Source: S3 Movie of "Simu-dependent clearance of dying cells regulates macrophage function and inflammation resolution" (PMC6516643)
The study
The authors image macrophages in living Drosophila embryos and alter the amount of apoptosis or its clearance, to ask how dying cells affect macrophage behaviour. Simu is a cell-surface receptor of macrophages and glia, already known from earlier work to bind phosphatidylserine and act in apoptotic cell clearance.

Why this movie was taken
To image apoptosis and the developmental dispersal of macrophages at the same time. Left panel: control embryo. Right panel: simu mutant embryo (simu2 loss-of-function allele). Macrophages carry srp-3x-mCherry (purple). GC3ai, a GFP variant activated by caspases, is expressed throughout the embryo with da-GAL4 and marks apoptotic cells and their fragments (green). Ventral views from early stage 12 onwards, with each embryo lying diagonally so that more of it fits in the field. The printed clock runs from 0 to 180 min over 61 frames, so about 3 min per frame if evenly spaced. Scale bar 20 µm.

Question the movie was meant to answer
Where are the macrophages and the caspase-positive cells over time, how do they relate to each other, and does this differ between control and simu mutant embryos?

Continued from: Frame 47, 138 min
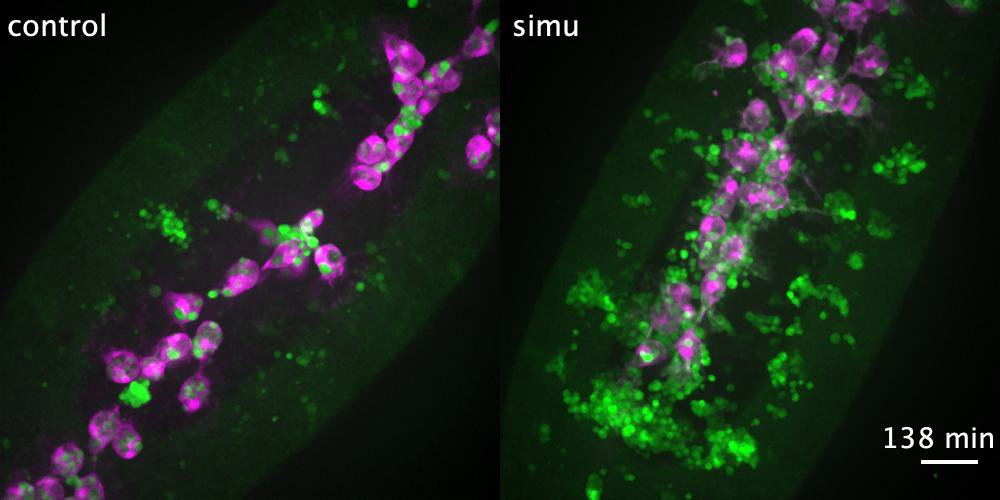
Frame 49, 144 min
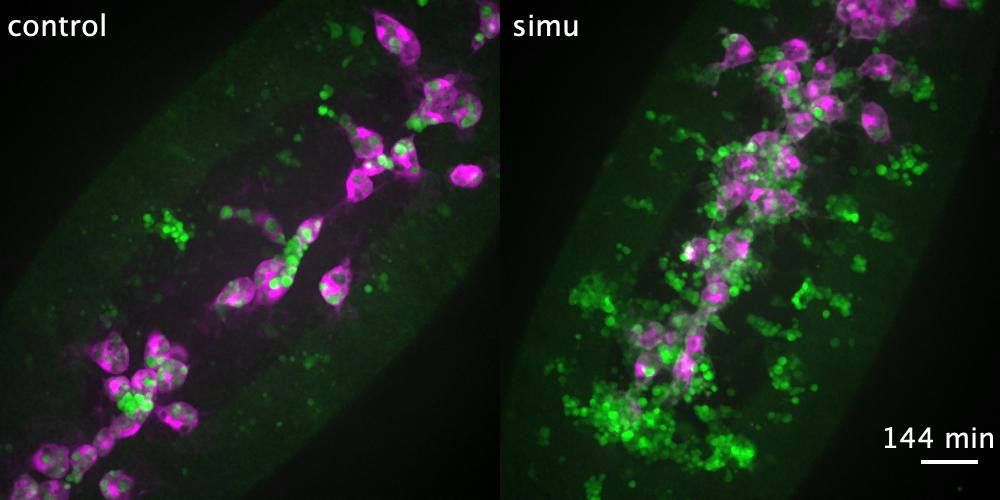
Control macrophages converge on the fresh rear corpse while other sites trade partners. The lobed dying cell is now a compact group of round bodies ringed by macrophages: cells ahead of it pull back from the mid-trunk file as others close in from behind. This supports attraction, though the lag of nearly 20 min since it brightened suggests that recruitment is slow. Mid-trunk, a lateral macrophage touches the shared corpses at 141 min and withdraws by 144, as the corpses are drawn into a beaded row between the remaining phagocytes. Brief contact is therefore not commitment. The gap toward the head is bridged again by a thin process, while the head-end corpse cluster parts, with debris on both sides. One macrophage there joins lateral debris through a corpse-beaded stalk, probably drawing cargo in.

In the simu mutant, macrophages bunch around mid-file debris. The leading cells advance roughly 5–9 µm to the near edge of the rear band, which remains largely uncleared.

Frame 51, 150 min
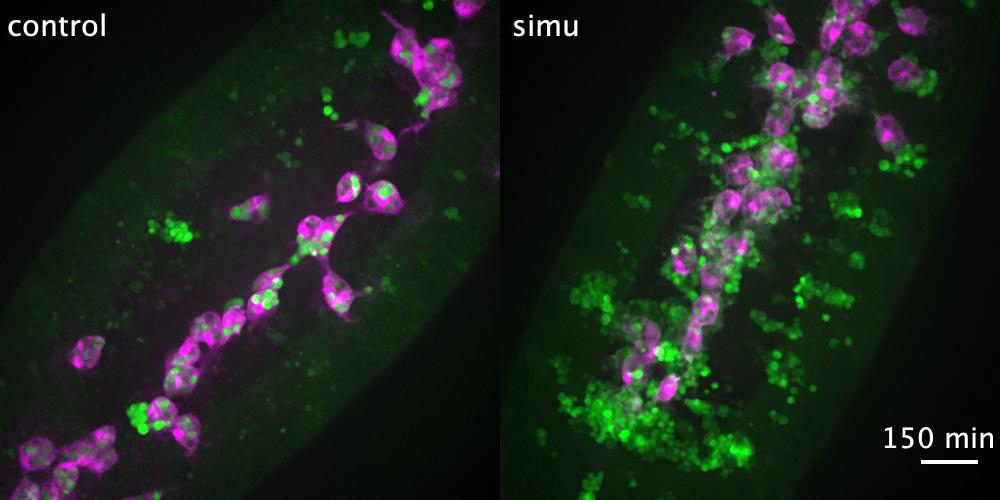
Control macrophages share out corpses and then separate. The mid-trunk corpse row splits by 147 min into two portions joined by a thin beaded strand; by 150 min macrophages largely enclose each. Behind them, the rearmost mid-trunk cell moves about 17 µm rearward and closes the gap to cells leaving the fresh rear corpse. The macrophage ring there opens until only two cells remain close on one side, leaving much of the corpse exposed. This weakens the case for sustained attraction that I made at 144 min. A lateral macrophage has compacted around nearby GC3ai-positive bodies, consistent with uptake. At the head end, the corpse-beaded stalk has thinned to a fine process that still points at the lateral debris, which has hardly moved, so capture there is not yet settled.

In the simu mutant, a leading macrophage advances about 8 µm into the near edge of the rear band, and another moves onto a lateral clump. Both show motility, yet the bulk of the band remains uncleared.

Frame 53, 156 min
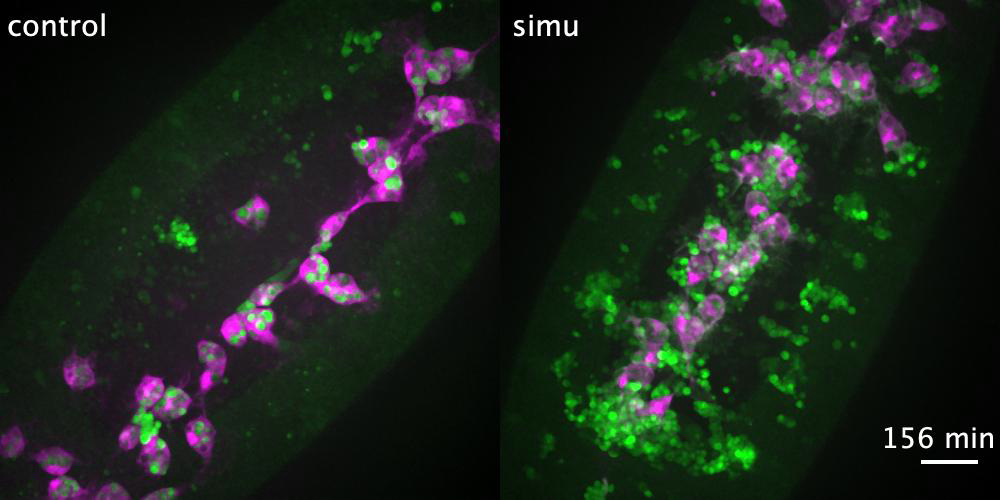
Control macrophages re-engage the fresh rear corpse. At 153 min most of it is still exposed, but by 156 min two corpse-laden cells have detached from the end of the mid-trunk file and moved roughly 12 µm onto its headward side, mostly in the last 3 min, while another flanks it from the rear cluster. Convergence from both directions revives the case for attraction that I weakened at 150 min, although a former neighbour stays apart and the corpse persists, so recruitment looks intermittent. At the head end, the macrophage that had reached out to lateral debris now pulls it in: one bright body travels about 17 µm in 6 min to lie within the cell's mCherry outline, while its untouched neighbour hardly moves. This is the clearest capture so far, made through a thin process. That cell has joined others beside the head group, and a stretched macrophage bridges the gap behind them by 156 min.

In the simu mutant, the file parts as anterior macrophages draw back into a transverse group, leaving a gap of about 15 µm before the debris-rich middle cells. The leading cell pushes about 6 µm deeper into the rear band. Motility therefore continues, but most corpses remain around and beyond these cells.

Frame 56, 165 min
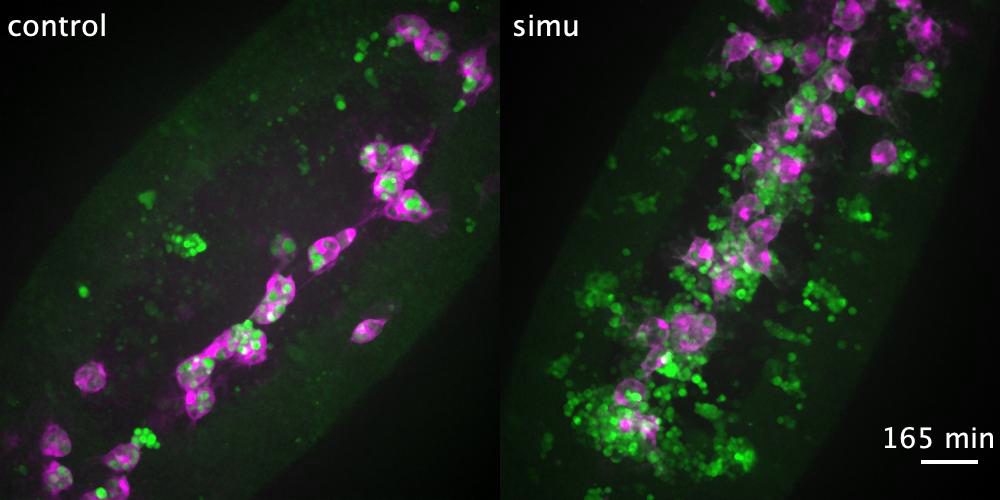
Control macrophages bridge corpse sites and then abandon them. By 159 min the midline file runs from the head group to the rear cluster, passing the fresh rear corpse. By 162 min its headward neighbours have pulled back, and at 165 min one macrophage remains on a smaller but still exposed remnant. Local attraction may be weak or outcompeted, since the convergence I noted at 156 min did not last. Uptake seems to be piecemeal: a bright body touching the rearward neighbour at 159 min is gone from the remnant at 162, when that side holds a macrophage with a bright body inside. Further forward, a head-group cell joins the corpse-laden cluster, which then detaches and compacts, keeping a thin link rearward. A corpse-carrying macrophage leaves the file, trails a thin process and moves roughly 12 µm, mostly laterally, relative to nearby debris, so cargo again does not immobilise it. The off-midline macrophage shifts midlineward as its mCherry fades, probably sinking out of focus.

In the simu mutant, the anterior group streams trunkward and closes the gap by 162 min, rebuilding a continuous file. A second macrophage follows the leader into the rear band, but most corpses there and laterally persist.

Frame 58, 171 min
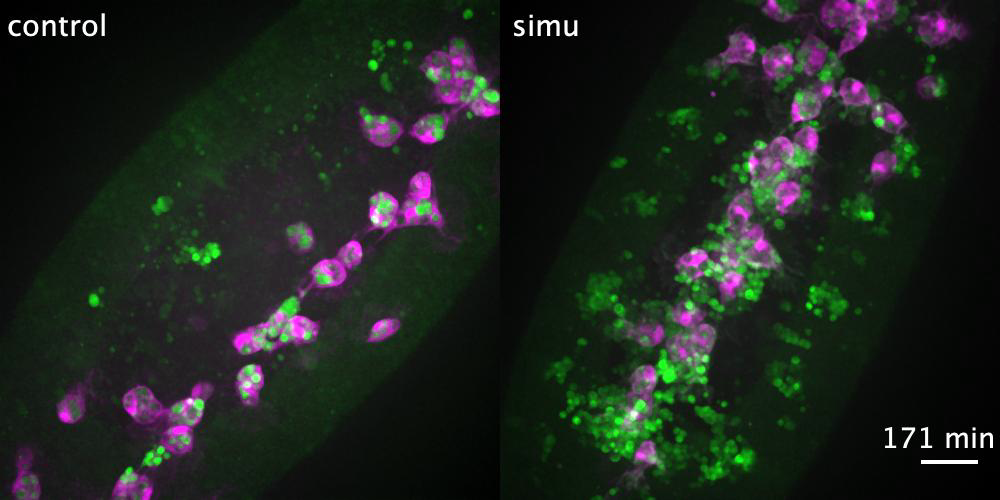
Control macrophages exchange partners again, several moving while full of corpses. Two heavily loaded cells leave the head-end corpse cluster and travel roughly 13 µm headward relative to nearby debris, as head-group cells draw together toward them. Their departure uncovers a corpse-poor macrophage, which settles against a loaded cell left behind. Mid-trunk, the file separates from the cells behind by 168 min; the remaining cells spread around a beaded row of GC3ai-positive bodies, keeping a thin link headward. At the rear, two macrophages move back to the exposed remnant, which by 171 min is drawn out between phagocytes at both ends, so it still draws intermittent visits. A lateral cell joins them after about 14 µm. The off-midline macrophage returns with corpses inside, consistent with its earlier fading being loss of focus.

In the simu mutant, the leader pushes about 8 µm deeper into the rear band and another macrophage moves toward a lateral clump. Both clumps and band persist, so reaching corpses is not enough to clear them quickly.

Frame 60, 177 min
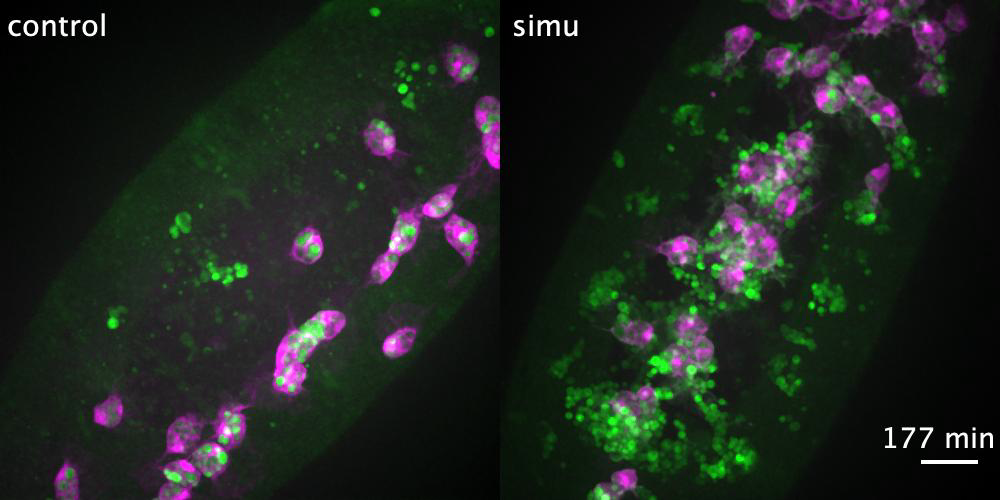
Control macrophages are enclosing corpse remnants that had stayed exposed. One leaves its headward partner by 174 min and moves about 13 µm onto the mid-trunk beaded row, where by 177 min mCherry surrounds a central band of GC3ai-positive material. The rear remnant is likewise no longer distinct, and corpse-filled macrophages occupy its place. Uptake is likely, nearly an hour after that cell's GC3ai appeared. Another loaded cell travels roughly 16 µm to the rear cluster. Headward, the abandoned partner and a cell from the forward pair link with a loaded neighbour, leaving a mid-trunk gap. These distances discount a sideways drift of about 10 µm shared with debris, probably the embryo shifting or rolling. Lateral debris without macrophages persists, so clearance depends on contact in controls too.

In the simu mutant, the leader passes about 12 µm beyond the rear band, leaving its corpses behind. By 174 min it touches another macrophage there that holds a large GC3ai-positive body, so cells are also present behind the band, perhaps arriving from the tail end. Another macrophage remains surrounded by debris in the band, and a lateral cell reaches its clump. Slow clearance thus persists despite contact, as expected if corpse handling is defective.

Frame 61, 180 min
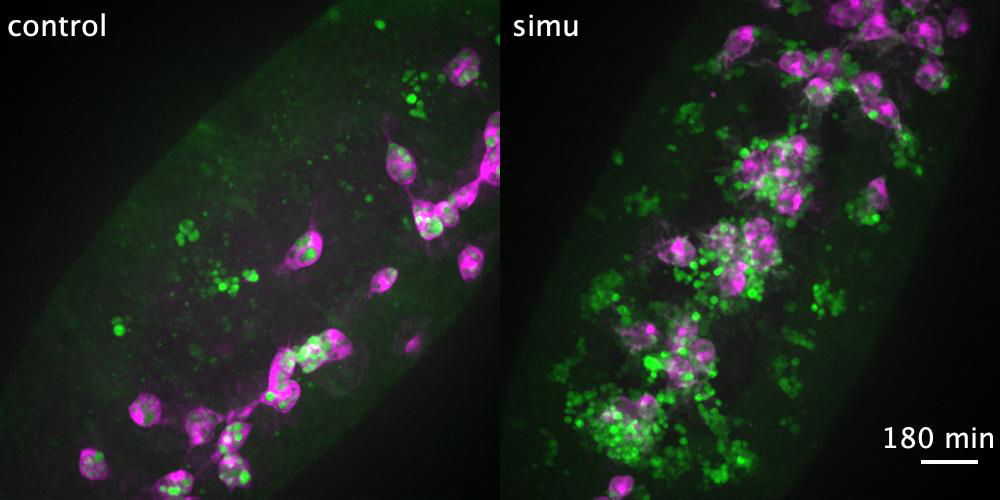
Control macrophages keep exchanging partners as they work. The forward trio breaks up: its most heavily loaded cell moves about 9 µm headward after allowing for drift, joining a chain to the head group, while its rear neighbour is left isolated. A lateral macrophage approaches and touches the loaded cell through a thin process. The mid-trunk mass sends a process to the cells behind, but its central GC3ai-positive bodies now bulge between phagocytes with less mCherry around them, so the enclosure I inferred there at 177 min was probably incomplete. At the site of the fresh rear corpse, by contrast, GC3ai-positive bodies lie inside macrophages. Two off-midline rear cells appear to move about 11 µm midlineward.

In the simu mutant, macrophages largely hold their places among corpse clusters; one lateral cell moves about 5 µm onto its clump, and the rear band persists. After three hours, about 70% of bright GC3ai-positive material in the control overlaps macrophages, which still roam, against about 40% in the mutant, whose macrophages sit amid uncleared debris. That fits defective clearance. The mutant's later spread may partly reflect its younger stage, and one embryo of each genotype cannot show that corpse load slows dispersal.

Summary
Embryonic macrophages disperse along the ventral side while engulfing dying cells. In the control, macrophages were already among corpses within the first 12 min. By 54 min they formed a spaced midline row, each settled on debris, and by 75 min, and again by 93 min, a nearly continuous file. From about 57 min, whole cells newly positive for GC3ai appeared among them; one brightened from 81 min and broke up after 108. Some were taken up within about 10 min, while one that appeared at 120 min stayed partly exposed until 171 and was probably enclosed by 177. Corpse-laden cells repeatedly linked, separated and moved, some laterally. At 150–156 min one drew a lateral corpse fragment about 17 µm into itself.

In the simu mutant, headward tissue flow, probably germ band retraction, carried a large corpse band into view and stopped by about 42 min. Macrophages accumulated among anterior corpses and formed a packed file by 117 min. Fine processes entered the band from 135 min; the leader moved in from 150 min and passed it by 177. Macrophages apparently enclosed some GC3ai-positive material, yet at 180 min they sat in clusters surrounded by corpses.

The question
Partly answered. In both embryos, caspase-positive cells precede most macrophages (0 min), and macrophages later overlap them along the midline. The share of bright GC3ai-positive material overlapping macrophages in projection rises from about 43% at 60 min to 71% at 180 min in the control, but only from 18% to 41% in the simu mutant. The difference in corpse load is clear. Slower dispersal is not established. The control's own tissue flow ended by about 15 min, so the mutant embryo is probably nearly 30 min younger, which could account for much of its roughly 40 min lag in forming a file. In the companion movies S1 and S2, dispersal looks grossly similar in simu mutants, with fewer midline macrophages in S1, and in other work they complete the midline file by stage 13/14 (PMC7428013). With one embryo per genotype, the movie cannot show that uncleared corpses slow macrophages.

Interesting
1. Corpse-filled control macrophages still migrate (84, 165, 171 min), so cargo alone may not immobilise them; contact with unengulfed corpses might. In other embryos corpse burden did not change basal motility at stage 15 (PMC7612538), although excess apoptosis impaired migration even when clearance worked (PMC7428013). I am fairly sure of the movement, not of the cause. Tracking speed against internal and external corpse number, in both genotypes, would test this.

2. Control macrophages repeatedly visited and left the dying cell that appeared at 120 min, and probably took it up piecemeal over nearly an hour. Several macrophages are often needed to clear one fragmenting corpse, though recruitment and uptake typically take 5–7 min (PMC7612538), so this one was slow. Its "eat me" or attractive signal may develop slowly, or compete with other cues. Confidence is moderate, because depth is uncertain. Laser-induced single-cell apoptosis, imaged in 3D with a phosphatidylserine sensor, would test it.

3. Simu mutant macrophages contain GC3ai-positive bodies and large dim compartments (from 93 min), suggesting Simu-independent uptake, perhaps through Draper, with or without slow digestion. Confidence is moderate for uptake and low for digestion, since acid quenches GC3ai (PMC7612538). An acid-resistant corpse label, lysosomal markers and simu draper double mutants would help separate these.

